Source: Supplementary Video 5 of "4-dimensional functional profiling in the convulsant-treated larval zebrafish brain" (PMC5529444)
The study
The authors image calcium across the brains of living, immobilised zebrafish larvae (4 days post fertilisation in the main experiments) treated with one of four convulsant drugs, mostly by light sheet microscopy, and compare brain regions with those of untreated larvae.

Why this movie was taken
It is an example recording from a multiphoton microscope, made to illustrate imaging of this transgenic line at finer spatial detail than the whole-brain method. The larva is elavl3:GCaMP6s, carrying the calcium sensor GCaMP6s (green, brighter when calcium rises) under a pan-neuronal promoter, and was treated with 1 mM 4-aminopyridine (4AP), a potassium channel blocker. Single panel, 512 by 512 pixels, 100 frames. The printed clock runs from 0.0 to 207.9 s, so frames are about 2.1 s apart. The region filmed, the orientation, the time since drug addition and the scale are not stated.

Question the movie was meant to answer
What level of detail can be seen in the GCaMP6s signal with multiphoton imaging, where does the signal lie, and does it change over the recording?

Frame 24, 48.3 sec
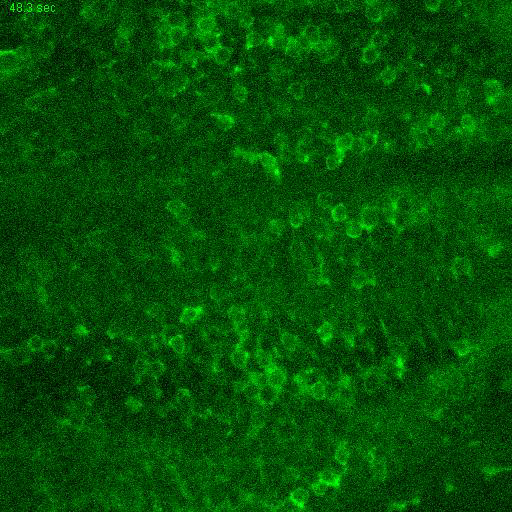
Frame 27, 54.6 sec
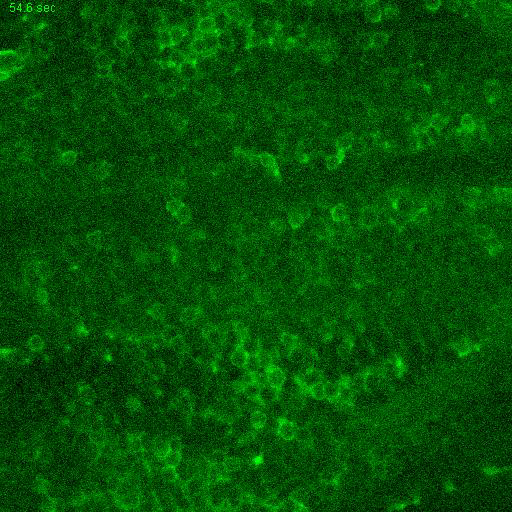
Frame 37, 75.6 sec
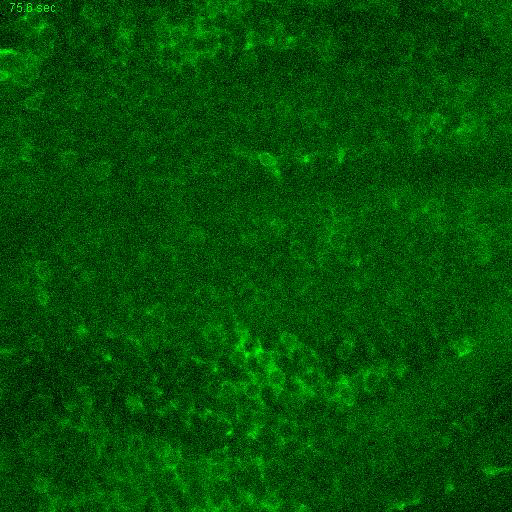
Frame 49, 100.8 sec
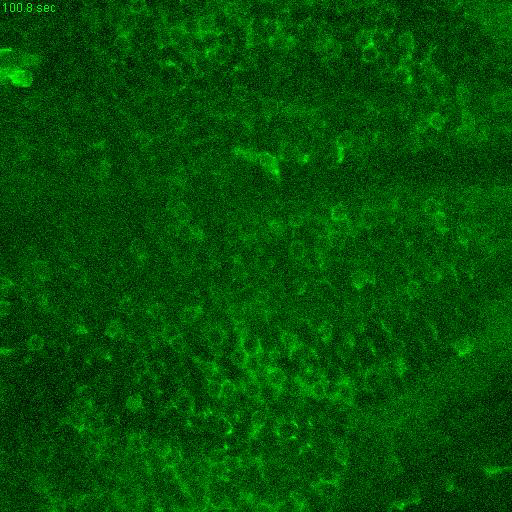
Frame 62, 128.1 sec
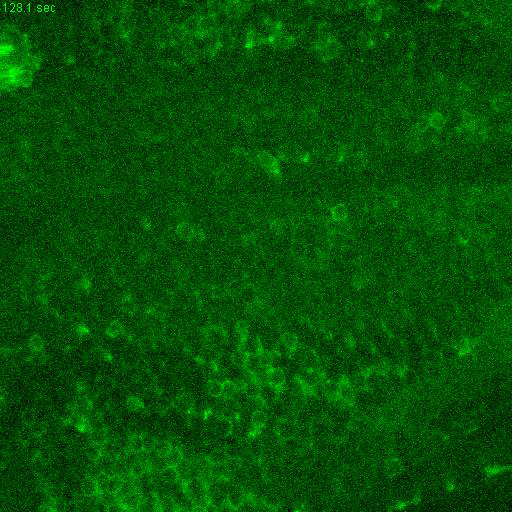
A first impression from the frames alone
Discharges may be built from two modules: a sparse set alone at 48 s, sparse then dense at 172-174 s, dense alone at 189-191 s. Seen: the adjoining pair, the row of rims along the strip margin and several outer-edge cells that light at 48-52 s occupy the same places as cells lit at 172.2 s. At 174.3 s the dense set joins or strengthens (tailed cell, crowded band rims, gap clusters), and these resemble the cells bright at 0 s. At 189-191 s the dense set returns, but the pair is not visible. The notes call the opening and 48 s events different ensembles; they do not report that the 48 s set reappears at the start of the 172 s event. Both sets are visible together at 172-178 s, so they fit in one section, which weakens a pure depth explanation for the missing dense set at 48 s. Inference: the 48 s event could be a start that failed to spread, 172 s a start that generalised, and 189 s a re-ignition that bypassed the starter set. Identities were matched by eye, and the tailed cell is already partly lit at 172.2 s.

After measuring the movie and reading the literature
Two brain cell groups burst separately or together
In one drug-treated zebrafish larva, two interleaved and mostly separate groups of nerve cells burst either alone or, on one occasion, about one frame (2 s) apart, but whether the first group sets off the second was not tested.

What is not known comes first. This is one larva and one joint event. Depth, cause and cell identity could not be tested, and the other movies lack single cells.

The first reader saw that cells lit at 48 s reappear at 172 s, and that a denser group returns at 191 s without them. I segmented 748 neurons and compared events cell by cell. The core holds when each group is chosen from one event and counted in the others. Of 87 sparse cells from 48 s, 77 respond at 172.2 s, 21 at 0 s and 12 at 191 s. Of 137 dense cells from 0 s, 103 respond at 191 s and 11 at 48 s. Reuse is well above chance when cells are shuffled within small blocks (71 against 35). The groups are not exclusive: 23 of 87 sparse cells also rise in a dense event, partly through crowding, and the low overlap is not clearly below shuffled chance.

Two facts extend the account. A weaker sparse event occurs at 100.8 s (32 of 87 sparse cells, 5 of 137 dense), and the opening event is also mostly dense. In the joint event 18 of 71 sparse cells but 1 of 88 dense cells have risen by 170.1 s. Neighbouring pairs show the same lag, so scan order is not the cause. One detail is wrong: the tailed cell is lit through most of the quiet period and does not join the dense set.

A change of depth is unlikely as the main reason. The mosaic of uninvolved cells persists across 172 s, though less tightly than between adjacent quiet windows (0.79-0.81 against 0.88), so a small axial shift is possible. Background subtraction biases dim cells downward and may hide weak sparse activity, but the isolated pair is dark at 0 and 191 s.

Two mostly separate groups are therefore well supported in this fish. The causal story, a starter that fails, succeeds or is bypassed, is not. The lead was seen in one of three dense events, and randomly timed sparse events would precede a dense peak this closely about 20% of the time. Independently driven networks, perhaps ordinary hindbrain motor populations, fit equally well. A medial stripe active with swimming is known, but identity is untested.

The source paper shows this field in Supplementary Figure 11 and describes one generalised wave in most cells; it does not separate the groups. The nearest opened paper describes small dispersed ensembles under 4AP in zebrafish tectum, and a later one leaves the link to seizure onset unaddressed. What remains new is the cell-by-cell reuse of two groups in one fish: a new case of a known kind.

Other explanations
DEPTH SHIFT between events: for, quiet frames after the dense events resemble each other (0.84-0.85) more than those just before 172 s (0.66-0.79), and the mosaic correlation drops from 0.88 to 0.79-0.81 there. Against, the mosaic persists and both sets are visible together at 172-178 s. About 10% as main cause.

DISPLAY PROCESSING: the frame mean is fixed at 79.5-80.2, so a background is subtracted and dim cells near bright ones are pushed down. This could hide weak sparse activity at 0 and 191 s: sparse cells there change by -2.4 and -1.9 while non-responding neighbours change by +0.4. Noise is unchanged during events, so contrast is not rescaled. Average ring contrast of sparse cells rises from 7 to 11 at 191 s and is 12 at 0 s (17-18 in their own events), against my reading; neighbour intrusion explains part of it. The isolated pair is dark. About 5% as the whole explanation.

ONE ENSEMBLE AT DIFFERENT STRENGTHS: against, correlations near zero between 48 s and 0 or 191 s, and most sparse cells missing from the strongest event. Under 5%.

LINE-SCAN TIMING: rejected for the order by matched neighbours and row bands.

CHANCE COINCIDENCE of two independent networks at 172 s: open (0.20 for a lead of 0-2 frames, 0.34 for within 2 frames either way).

REFRACTORY sparse set at 191 s, 19 s after firing: possible, untested.

ORDINARY MOTOR OR SENSORY POPULATIONS driven harder by 4AP: compatible, about 50%; no tail or nerve record exists to test it.

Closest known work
NEAREST: PMC6424556 (opened). Larval zebrafish tectum at single-neuron resolution: small, dispersed coactive ensembles under 4AP, larger ones under PTZ; ictal-like events involve over 90% of cells in view. Same: 4AP ensembles in a larva. Differs: tectum, and 4AP at 4 mM treated as a non-seizure state; the sections read do not compare one ensemble's membership across sparse and generalised discharges. What is left as new: cell-by-cell reuse of two mostly separate sets, each firing without most of the other, in one fish.

PMC8184515 (opened in part): stxbp1b mutants show interictal ensembles; states that a link between ensembles and ictal onset was not addressed.

PMC6707163 (opened in part): PTZ, two-photon, local preictal synchrony then abrupt recruitment of more than 90% of neurons. A state transition, not short repeated discharges with two memberships.

PMC6134141 (opened in part): a medial glycinergic hindbrain stripe active with swimming. A lead for what the sparse rows could be, not an identification.

PMC5550430 (not opened; abstract opening): mouse cortex, interictal and ictal events both start as standing waves.

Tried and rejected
Line-scan timing as the source of the order. Lateral drift or repeated frames. Contrast rescaling (noise constant). Broad anatomical banding as the source of overlap (block shuffle; image shift, where the 48 s to 172.2 s pixel correlation falls from 0.55 to 0.23-0.27 at 10 px). Circular cell selection (all-cell correlations; sets chosen from single events). The tailed cell as a dense-set member.

Against or empty: factorisation with 2-3 components does not isolate the sparse set. The sparse-dense overlap is not significantly below shuffled chance, so active exclusion is not shown. In the lowest rows (300-500) the 48 s map is weakly positive with the dense events (0.07, 0.12) rather than negative. Mirror symmetry of the sparse set gave no clear axis (best 0.40, median 0.32). Wide-field regions cannot test membership. Axial position could not be measured.

